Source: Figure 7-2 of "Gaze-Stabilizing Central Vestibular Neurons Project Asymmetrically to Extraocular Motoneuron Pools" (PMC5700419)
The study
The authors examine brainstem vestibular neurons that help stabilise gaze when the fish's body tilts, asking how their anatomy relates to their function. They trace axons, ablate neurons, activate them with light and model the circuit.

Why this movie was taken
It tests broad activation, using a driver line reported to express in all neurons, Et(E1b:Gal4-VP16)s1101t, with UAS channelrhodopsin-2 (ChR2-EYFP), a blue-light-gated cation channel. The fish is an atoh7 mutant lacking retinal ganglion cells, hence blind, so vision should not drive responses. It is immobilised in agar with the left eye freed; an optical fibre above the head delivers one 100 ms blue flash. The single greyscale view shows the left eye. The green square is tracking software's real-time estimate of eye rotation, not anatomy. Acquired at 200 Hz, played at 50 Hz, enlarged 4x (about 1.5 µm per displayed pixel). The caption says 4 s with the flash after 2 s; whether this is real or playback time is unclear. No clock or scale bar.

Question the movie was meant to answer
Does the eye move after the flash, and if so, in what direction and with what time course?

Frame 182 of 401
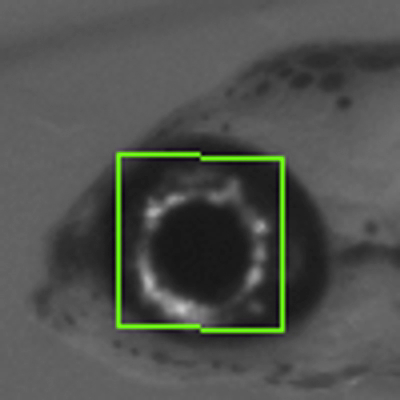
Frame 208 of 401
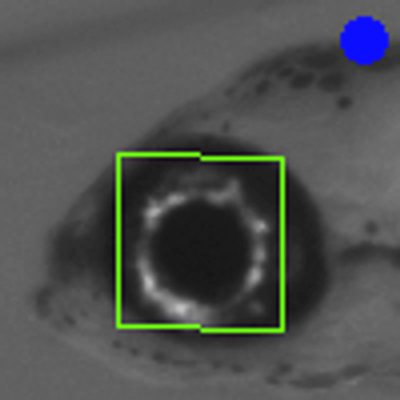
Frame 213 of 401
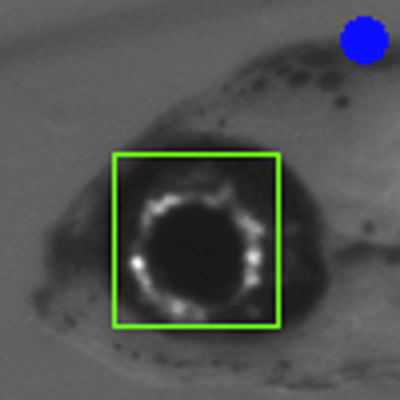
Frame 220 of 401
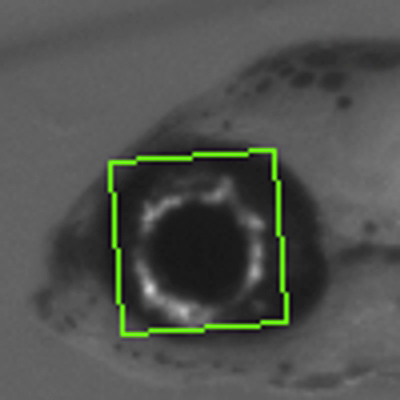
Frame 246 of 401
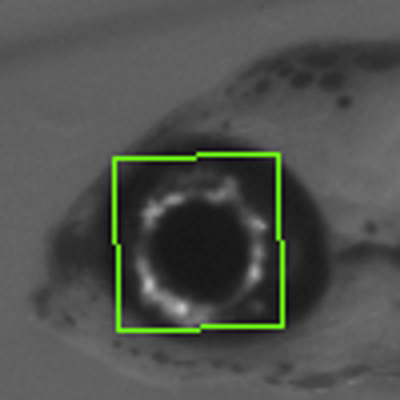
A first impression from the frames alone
A fast jerk of globe and head comes before clear torsion. Seen: between frames 208 and 213 the pupil and head landmarks shift and the iris highlights redistribute (front edge and rear brighten, others dim) while the iris pattern turns little. Clear torsion is present by 218-220. By the notes' 5 ms timing, the jerk begins about 10 ms after tissue at the back of the head brightens. Inference: this may be two motor stages, with directly lit motoneurons co-contracting eye and trunk muscles first and unequal torque emerging later. A purely mechanical displacement of the globe by a body twitch is also possible.

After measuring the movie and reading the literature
Light flash jerks eye forward before it twists
In one flash in one blind fish whose neurons can be driven by blue light, the head twitched and the eye shifted towards the nose about 10 ms after the light arrived, and the eye's main twist peaked tens of milliseconds later; the paper already reports the eye's two-part movement, though I did not find the head twitch there.

What could not be tested comes first. No movie has trunk muscles paralysed, eye-muscle nerves cut, synapses blocked or ChR2 absent, so the cause is open. The evidence is one flash in one fish.

The jerk itself is real. The blue dot is drawn on frames 200-219, but tissue at the rear brightens only from 207 to 221: 15 stored frames for a nominal 100 ms flash. The Methods admit missed frames, so times are lower bounds. At 209 dorsal head landmarks rise 4-5.5 pixels and the nose shifts about 4. The pupil shifts towards the nose in the same frame, reaching about 4 pixels at 212-213 by strict thresholds but only about 2 by the bright ring. The downward part depends on the measure. The rear iris brightens about 40% while the bottom dims 30%; the front shows no net gain, which narrows the reader's description.

Clear torsion follows: about 2 degrees at 214-217, peaking at 6 degrees at 223. At 209-213 it cannot be measured, and the tracker's 26-degree swing is false.

Against a simple two-stage story, the nasal shift does not vanish. Relative to the head it is greatest at 209-210 and still 2-3 pixels at 217-226. The nasal movement leads and torsion peaks later, but they overlap. At 209-210 eye and fitted head motion point opposite ways horizontally, which speaks against rigid carrying; the head deforms, so lag of a loosely held globe is not excluded. Outer-globe fits did not separate translation from rotation. Co-contraction and direct motoneuron drive are compatible but untested.

In the vestibular-only movie no early jerk appears, 0 of 1, and a jerk this large would probably have shown at its 20 ms sampling. That is a different driver line.

The paper already has the eye part. The caption attributes tracker failure to a nasal-ward component before downward torsion. Figure 7C plots one trace with an early lobe, called nontorsional, then a peak near 125 ms; 1 of 6 fish shows it. That trace averages many trials, so it should recur in this fish, but five others lack it. Figure 6 covers only the vertical and torsional circuit. I did not find the head twitch in the passages read.

The nearest other paper I opened, PMC3640207, saw convergent eyes with body movement under broad ChR2 drive, at much longer latency. What is left as new is a head twitch in one fish. The observation stands; novelty is low.

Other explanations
1. Globe carried by the body twitch alone: about 0.2. For: both start at 209. Against: eye and fitted head motion oppose at 209-210 and a nasal offset remains at 217-226. Inertial or agar-related lag of the globe is not excluded.
2. Co-contraction pulling the globe inward: about 0.2 as a contributor. Untested: one lateral view has no depth. The 13% pupil enlargement shrinks to under 1% at 213 at threshold 35-40, although 4-5% remains at 211. Highlight changes are one-sided, which fits tilt.
3. Tracker artefact: true for the 26 deg box swing; raw tissue movement is real.
4. Light glare: unlikely (under 0.05). Light is on at 207 while iris sectors change by at most 1%.
5. One movement with a single time course: about 0.15. Against: nasal displacement is large at 209-213 and torsion peaks at 223. For: torsion may already be about 2 deg at 214, the first readable frame, and nasal shift is present at both times.

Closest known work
Nearest: PMC5700419 (source, opened in passages). Same fish and same order, nasal component then downward torsion. Left as new: the concurrent head twitch and frame-by-frame displacement, n = 1.
PMC3640207 (opened in passages): ChR2 in many brain neurons (HuC) evokes J-turns with convergent, nasalward eyes, absent in wild-type siblings. Same: broad drive gives nasal eye movement along with body movement. Differs: older fish, 60 Hz, tail latencies from 186 ms to about 1 s, no torsion, not blind mutants.
PMC7618498 (not opened; abstract opening only): extraocular motoneuron subsets in saccades; context.

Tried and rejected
First pupil centroid suggested a mainly downward shift and larger pupil; strict thresholds and edge fits showed this was largely dimming of the lower iris. My earlier reading that the nasal shift relaxes by 217 was narrowed: it returns by 220-226 and persists relative to the head. Gradient-edge fits at 209-210 and 229 were unstable (radius jumps of about 3 px). First head shifts by phase correlation jumped with the box overlay (chin -12 px) and were replaced by masked block matching. The globe-top patch hit the search limit and was ignored. Outer-globe fits did not give a clean nasal translation (dx +0.8 to +3, dy -2 to -4.6 at 209-213), so translation and rotation of the globe are not separated. Literature searches gave no closer case.

